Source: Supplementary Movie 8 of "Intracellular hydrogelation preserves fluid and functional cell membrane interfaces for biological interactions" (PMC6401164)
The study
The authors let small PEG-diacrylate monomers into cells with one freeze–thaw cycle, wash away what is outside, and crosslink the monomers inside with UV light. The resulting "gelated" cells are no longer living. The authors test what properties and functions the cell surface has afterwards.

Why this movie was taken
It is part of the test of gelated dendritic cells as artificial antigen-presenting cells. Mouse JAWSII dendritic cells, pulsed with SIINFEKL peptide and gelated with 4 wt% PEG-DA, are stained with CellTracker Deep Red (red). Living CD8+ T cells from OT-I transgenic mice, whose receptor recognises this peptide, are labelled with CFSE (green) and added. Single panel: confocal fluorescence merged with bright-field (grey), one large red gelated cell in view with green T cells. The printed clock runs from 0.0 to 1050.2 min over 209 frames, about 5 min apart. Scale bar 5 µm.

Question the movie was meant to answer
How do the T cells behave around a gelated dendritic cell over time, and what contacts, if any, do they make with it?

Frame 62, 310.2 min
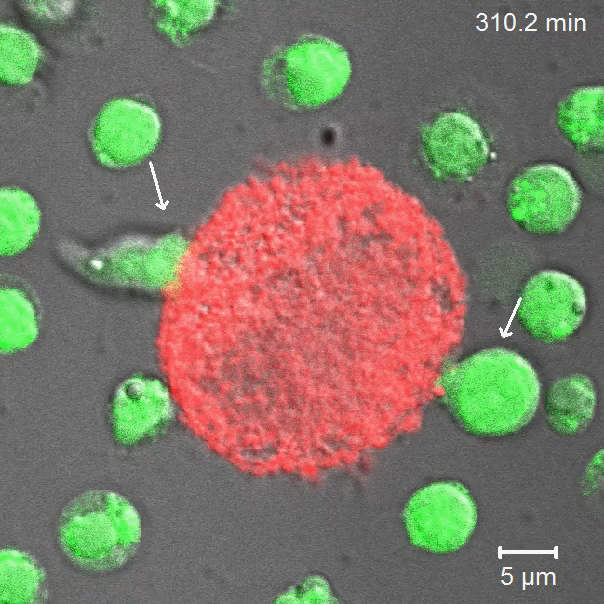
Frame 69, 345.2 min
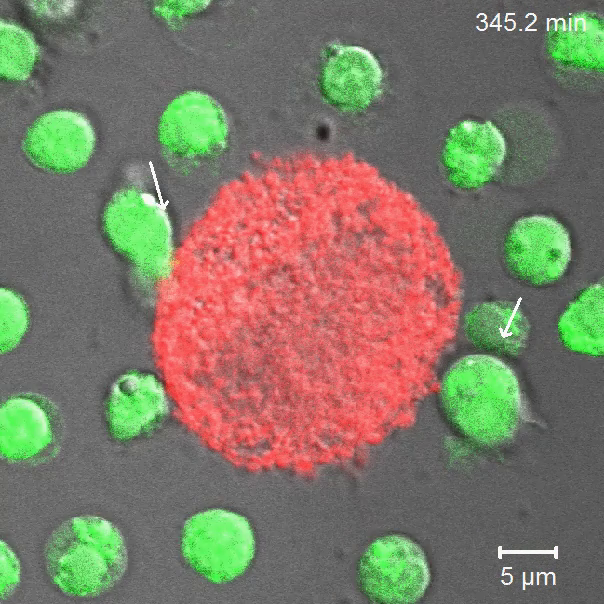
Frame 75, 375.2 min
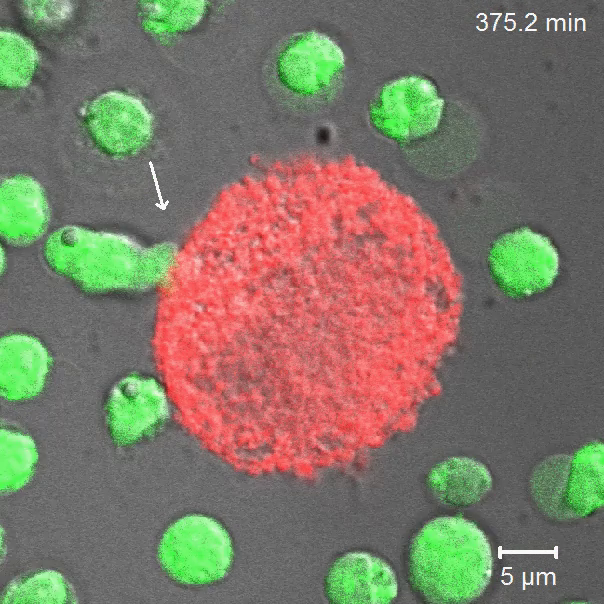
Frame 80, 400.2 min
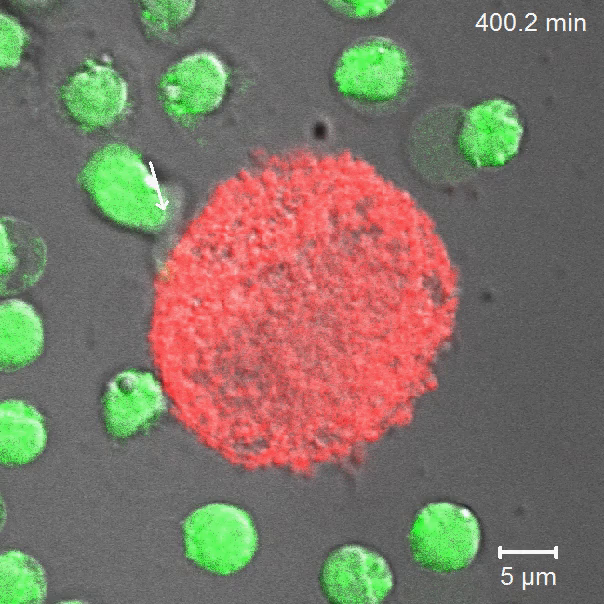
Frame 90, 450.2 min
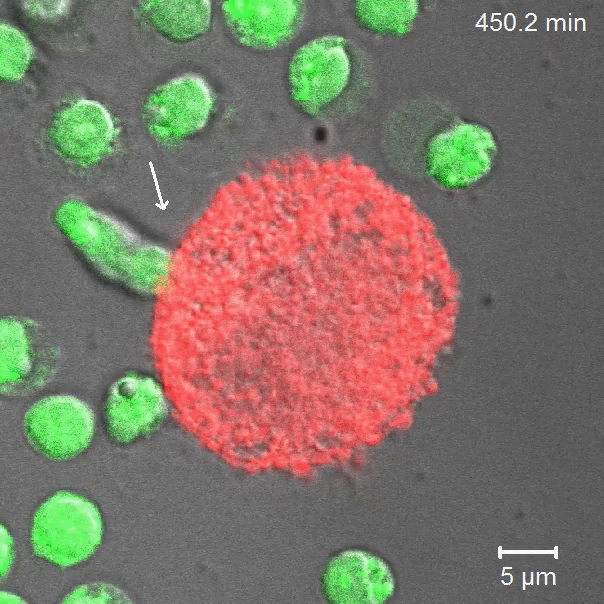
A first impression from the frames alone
A T cell keeps a foot on one patch for about three hours while its body folds, lifts and swings. The base stays near one patch while the body stretches to about 12 µm, leaves focus, lies along the shoulder and re-extends within 5–10 min. At 400 min only a faint veil joins the displaced body to a trace of CFSE at the old foot, and by 410 min cytoplasm fills the foot again. Established knowledge allows motile contacts (kinapses), but a kinapse usually slides over the presenting surface. Here the site is almost fixed and the cell is mobile around it. Inference: gelation may immobilise part of the ligand's support, so the T cell cannot drag its contact and instead pivots like a tethered cell.

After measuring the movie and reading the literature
T cell pivots on one fixed foothold
One living T cell kept a foothold a few micrometres wide at nearly the same place on a gel-filled dendritic cell for about three hours, while the rest of its body swung, folded and stretched around it, and then crawled away.

First, the limits. The full behaviour, a nearly fixed foot with a widely swinging body, is seen in one T cell of three strong contacts, all on one gelated cell. No movie of live or unpulsed dendritic cells exists, so the cause cannot be tested here.

What is seen is sound. After alignment to red texture the gelated cell does not rotate. The T cell touches the flank about 7 µm higher, reaches its site within one frame, and stays from frame 56 to 93. Its contact is detected in 36 of 38 frames and one point is covered in all 36; the centre has an SD of 0.69 µm, against a measuring floor of 0.10 µm from a motionless neighbour. Meanwhile the in-plane body ranges over 7.2 µm along the surface. At 400 min the body is 5 µm to the side, a weak signal remains at the old site, and it refills one frame later. The measure detects the landing jump and a late contact that slides.

Some measurements count against strict fixity. The foot follows the body a little (slope 0.14, or 0.24 without frame 80). Just outside the contour, SD is about 1 µm with a drift of about 1.5 µm. At frame 83 the patch is nearly empty, so uninterrupted attachment is inferred. The other two strong contacts have equally fixed feet (SD 0.48 and 0.41 µm), but their bodies move little sideways.

The proposed cause, ligand immobilised by gelation, is not supported. At 4 wt% all five tested proteins move about as in live cells, and CD80 gathers at T-cell contacts. MHC class I and ICAM1 were not measured, and ICAM1 is anchored on live presenting cells too, so the idea is not excluded. Glutaraldehyde-fixed cells cannot decide it, because they lose detectable ligand.

A simpler reading is a confined motile contact. The nearest paper opened shows naive human CD8 T cells staying more than three hours on small stimulatory spots while protruding in different directions. The source paper itself reports long-lasting but nonstatic engagements of 2-3 h. It does not report that the foot stays put while the body moves. That measured detail, on a cell unable to remodel its own cytoskeleton, is what is left as new; 3D imaging at shorter intervals beside living dendritic cells would show whether it is special.

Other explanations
1. Gelation immobilises ligand support (first reader). About 12%. For: immobile ICAM1 changes actin flow and spreading on bilayers. Against: at 4 wt%, 5 of 5 proteins tested move about as in live cells; CD80 gathers at T-cell contacts; ICAM1 is described as cytoskeletally anchored on live APCs too. Needed tests, none possible here: MHC-I and ICAM1 FRAP on G-DCs, and the same imaging on live DCs. Lack of engagement on glutaraldehyde-fixed DCs is not evidence either way: those cells show only about 0.2% staining for peptide-MHC and CD80.
2. Detachment and return between 5-min frames, or sliding out of plane. About 13%. For: frames 80, 83, 84 weak or shifted. Against: the same point is covered in 36 of 36 detected frames although a released cell moves about 4-5 µm per frame.
3. Physical interlock with the rough surface. About 5%. CFSE reaches about 0.7-1 µm inside the red edge and the red edge dims slightly, then recovers; optical overlap explains this as well.
4. Drift, rotation or display artefact. Below 1%.

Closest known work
PMC5775504 (opened) is nearest: naive human CD8 T cells stay over 3 h on 10-µm anti-CD3 spots while protruding in different directions. Same: duration, restless body held at a site. Differs: the printed spot imposes the site; here the patch is a few µm on a cell surface that presumably carries ligand all over. In that paper cells keep sampling within the spot. What is left as new: a measured, nearly fixed foot on a gelated cell.
PMC12993941 (opened): immobile ICAM1 on bilayers changes actin flow and spreading; no gelated cell, no pivoting found in passages read.
PMC5404712 (opened): synapse lasts hours yet is dynamic; DC actin matters for contact.
PMC7049817 (opened): T-cell cytoskeletal tension keeps synapse symmetry; no fixed foot with mobile body found in passages read.
PMC6682365 (abstract only): stable T-DC contacts need ICAM-1.

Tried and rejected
Mobility test by image correlation on movies 1, 4, 5, 7: dominated by static bars and display, and it ranked 40% gel as less stable than 4%; not used. CFSE inside the red edge as invasion: optical overlap not excluded. Body measure over all frames (r 0.66) mixed fragments with bodies; replaced by in-plane frames. Generalising the pivot to all contacts: rejected, because in the other two strong contacts the body's tangential SD is only 0.62 and 0.93 µm (range 2.8, 3.9). My earlier use of glutaraldehyde-fixed cells as an argument against immobilisation: dropped, as they lose detectable ligand. The bound round cell at 210 deg was used only as a measuring floor.

